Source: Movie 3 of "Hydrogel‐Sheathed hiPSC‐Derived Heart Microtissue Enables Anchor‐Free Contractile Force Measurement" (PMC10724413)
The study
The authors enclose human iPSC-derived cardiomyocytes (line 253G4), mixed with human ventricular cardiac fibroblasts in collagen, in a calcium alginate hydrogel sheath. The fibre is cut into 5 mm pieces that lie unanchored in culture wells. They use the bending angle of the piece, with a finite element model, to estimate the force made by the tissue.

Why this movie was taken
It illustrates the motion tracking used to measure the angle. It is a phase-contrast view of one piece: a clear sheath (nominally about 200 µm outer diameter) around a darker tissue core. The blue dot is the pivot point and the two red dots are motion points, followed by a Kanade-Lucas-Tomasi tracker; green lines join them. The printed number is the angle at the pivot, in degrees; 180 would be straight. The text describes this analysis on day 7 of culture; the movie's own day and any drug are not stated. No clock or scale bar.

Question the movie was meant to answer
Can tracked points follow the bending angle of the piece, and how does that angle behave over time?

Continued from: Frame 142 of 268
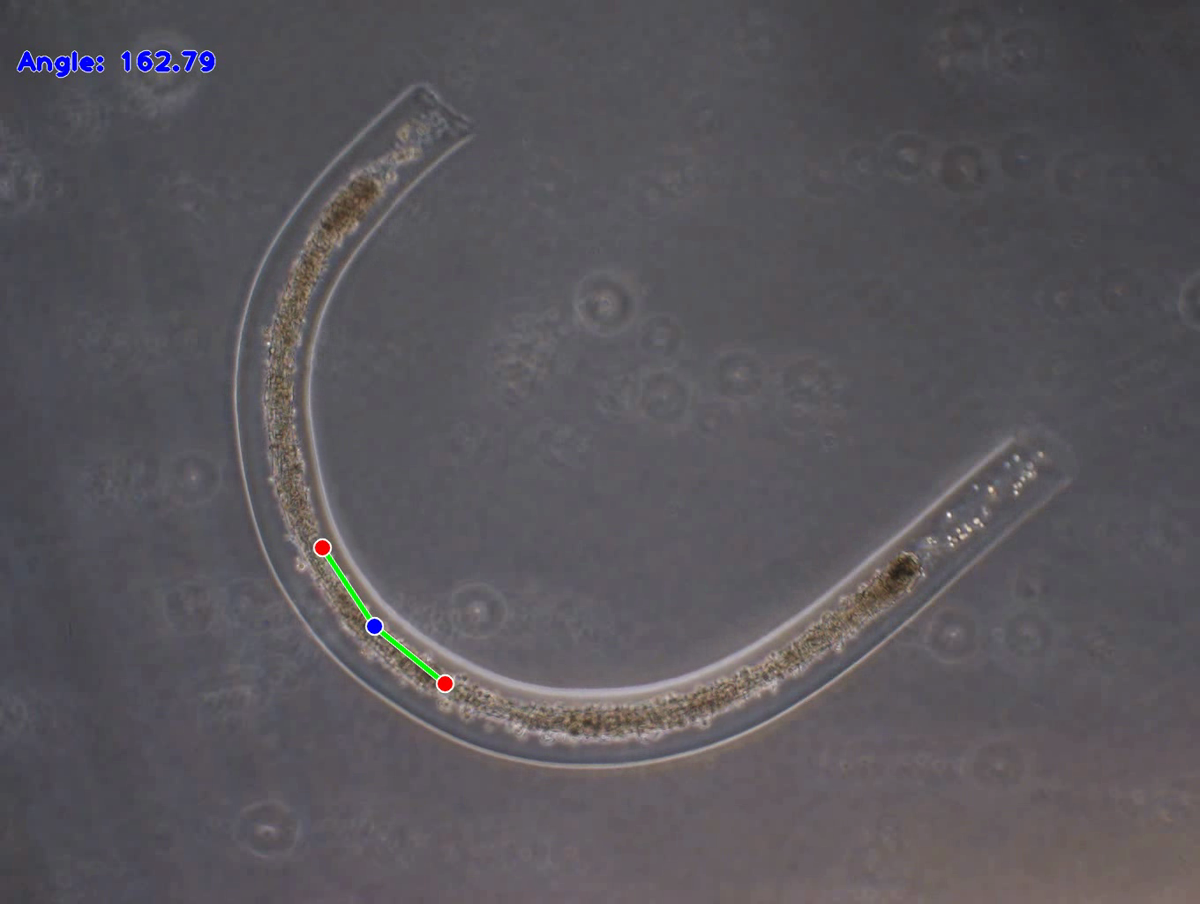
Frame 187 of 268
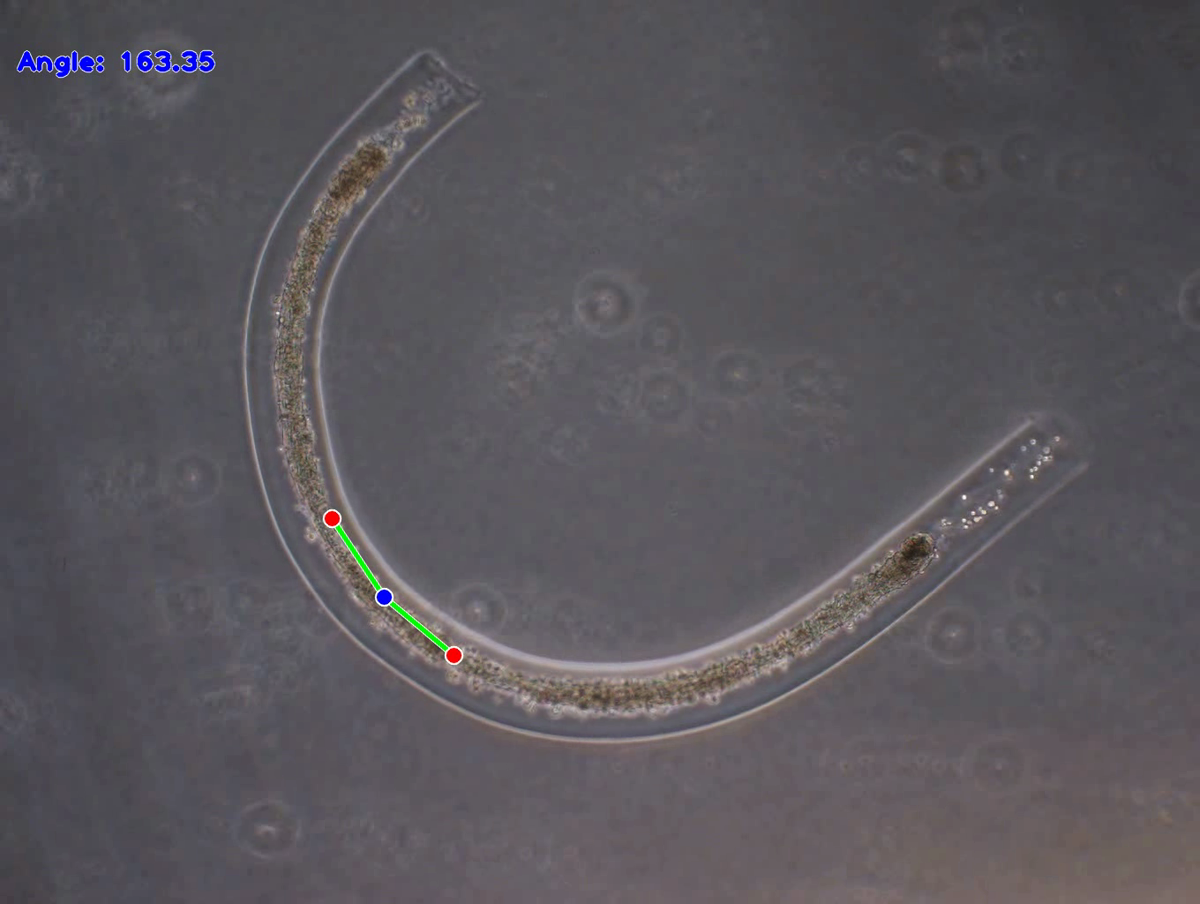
The heart tissue has clearly slowed its beat, without losing strength. Only three beats separate the two views, at intervals of about 12, 13 and then nearly 16 frames, the last being the longest rest so far. Each contraction still lasts about the same number of frames, so the cells are waiting longer between beats, not shortening or relaxing more slowly. Delayed pacemaking is the likeliest reason, since a stretch in frame timing would have widened the contractions too.

The angle falls from 163.36° to 162.0°, then regains most of that within three frames and settles onto a plateau that wobbles by about 0.2–0.3°. The 1.36° swing is the largest sampled, and the ends also close slightly further than in the last view. Contraction may be a little stronger after the longer rest; fatigue looks unlikely.

Both angle extremes rise again, by about 0.3°. The gap between the relaxed ends, which does not depend on the tracker, also widens by more than 1%. Slip therefore does not explain everything: sustained tension, or the gel's resting curvature, may be easing slightly.

The piece travels nearly 0.4 sheath widths, at an unchanged rate per frame although the beats are further apart. It glides on through the relaxed plateau, which favours a gentle current over crawling.

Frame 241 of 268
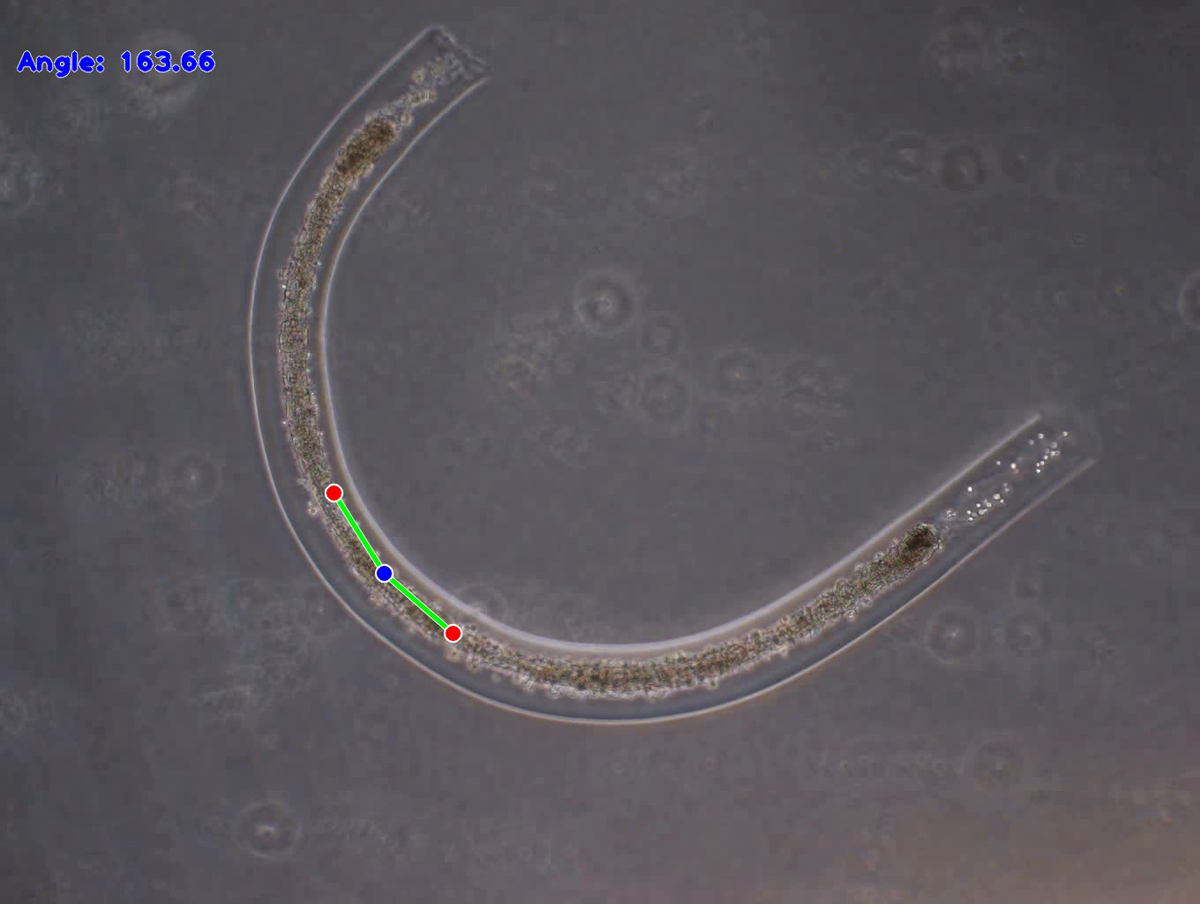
The heart tissue beats with steady strength at its new, slower pace while its resting bend eases a little. Four beats separate the two views, about 13–14 frames apart, and each contraction is still as brief as before. The angle falls from 163.70° to 162.35°, holds there briefly, then returns to 163.66°, with about two-thirds regained in two frames. This swing of about 1.35° matches the last, so neither strengthening nor fatigue appears between these views; calcium cycling and cross-bridge release within each beat are probably holding steady.

Both extremes rise another 0.3° or so, and the gap between the relaxed ends widens by about 1%, roughly half what the early beats would predict. Part of the rise therefore looks real. Slow yielding of the gel under the cord's pull should deepen the curve, so easing sustained tension or drag on the arms fits better, with tracker slip as the rest. The resting angle has climbed about 2° overall, more than one beat's swing, making the swing a safer readout of active contraction.

The piece travels only about 0.3 sheath widths, roughly 40% slower per frame than before. In the later rests its glide almost stops, while each contraction and recoil still carries it a small step toward its open side. A fading current plus weak, beat-driven crawling would fit this better than either alone.

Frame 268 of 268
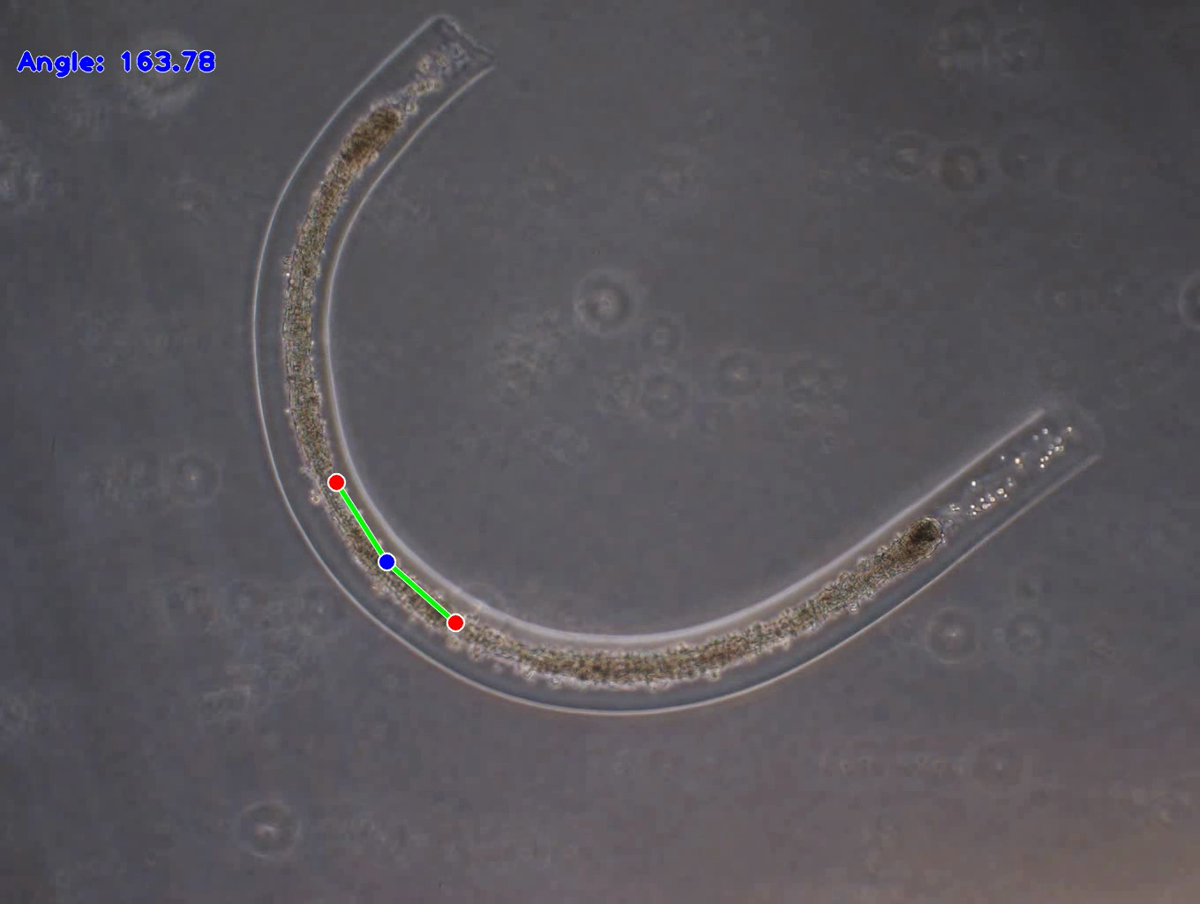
The heart tissue completes its last full beat at the slower pace. Two beats separate the views, each about 14 frames after the one before. The angle falls from 164.01° to 162.73° and regains about four-fifths of that within three frames, ending at 163.78°. The 1.28° swing is close to the last, so excitation, calcium cycling and cross-bridge release probably stay steady to the end. Stray cells in the sparsely filled arm streak as closing begins and again during recoil, marking the fast phases.

The first beat swung only about 0.95°. The ends, which do not depend on the tracker, also close further now, by 9.6% of their gap against 8.9% then. A small gain in shortening is therefore likely, though much less than the angle alone suggests.

Compared with the last sampled beat, both extremes rise about 0.3–0.4°. The gap between the relaxed ends widens by less than 1%, so this step adds little support for easing sustained tension.

The piece moves another sixth of a sheath width or slightly less, mostly in a small step with each contraction and recoil and hardly at all during rest. The tracker therefore follows each beat of a moving, unanchored piece, but its absolute angle is less trustworthy than its swing.

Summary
Coupled cardiomyocytes pull along a compacted cord on the concave side of an alginate sheath. Each contraction bends this free piece and stores elastic energy, and recoil reopens it as tension falls. Calcium-triggered cross-bridge cycling presumably drives the beat, but calcium was not imaged.

Recording opens late in relaxation. The first full contraction runs through frames 8–10, and most recoil is over by frame 12. Twenty-two contractions are visible and none is missed. Closing is about 1.4 times faster than opening. Intervals of about 10.5 frames begin to lengthen near frame 90, reach nearly 16 frames once (about frames 162–178), then settle near 14. Contraction itself stays about 3.7 frames wide at half depth, so only the rests lengthen. The ends close by 8.9% of their gap at first and 9.6% at the end, so the tissue shows no fatigue.

The relaxed angle rises from about 161.6° to 164.0° and the relaxed ends spread about 6% further apart, so the resting bend eases somewhat. The piece also travels nearly two sheath widths toward its open side, more slowly after about frame 205. Without a clock, all rates are per frame.

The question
Yes for tracking relative bending; only partly for absolute angle. The three points stay with the moving piece throughout. The angle falls with every contraction and rises with recoil, matching independent movement of both arms. It behaves as a fast, repeated dip of about 0.9–1.4° on a baseline that climbs about 2.4°. Judged by how gap and angle change together within a beat, the wider end spacing accounts for only about a third of that climb. The rest is tracker slip or straightening confined to the tracked stretch. Beat swing is therefore the safer readout, though single swings carry about 0.2° of noise. The movie does not measure force, and the short tracked stretch samples only part of the bend.

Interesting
1. The beat rate falls by about a quarter, gradually from near frame 90, entirely through longer rests. A uniform change in frame timing would also have widened the contractions, so slower pacemaking is likelier. Cooling slows iPSC-derived cardiomyocytes [PMC10098744], but it would usually prolong contraction too, and none is seen; medium changes are another possibility. The slowing is nearly certain per frame, its cause unknown. Test with timestamps, temperature control and pacing.

2. The end-to-end swing grows by about a seventh as the rests lengthen, and larger swings tend to follow longer rests. Many iPSC-derived cardiomyocytes are reported to contract less at higher rates [PMC7511828], and longer rests could let calcium stores refill. However, the resting bend eases over the same period, and both could share a slow cause. I am fairly sure of the growth, unsure of its mechanism. Test by pacing at several rates with calcium imaging, then blocking myosin with blebbistatin to separate cell tension from gel shape.

3. Travel has two parts. Until about frame 205 the piece usually glides on through its rests, at about 0.008 sheath widths per frame overall, and this rate holds while beats grow further apart, which points to a current. Afterwards the rests are nearly still, and it advances about 0.03–0.06 widths per beat, mainly during contraction and recoil, which points to weak crawling through unequal drag or floor friction. My confidence is moderate. Test by stopping contraction, changing pacing rate, and tracking suspended beads beside the piece.

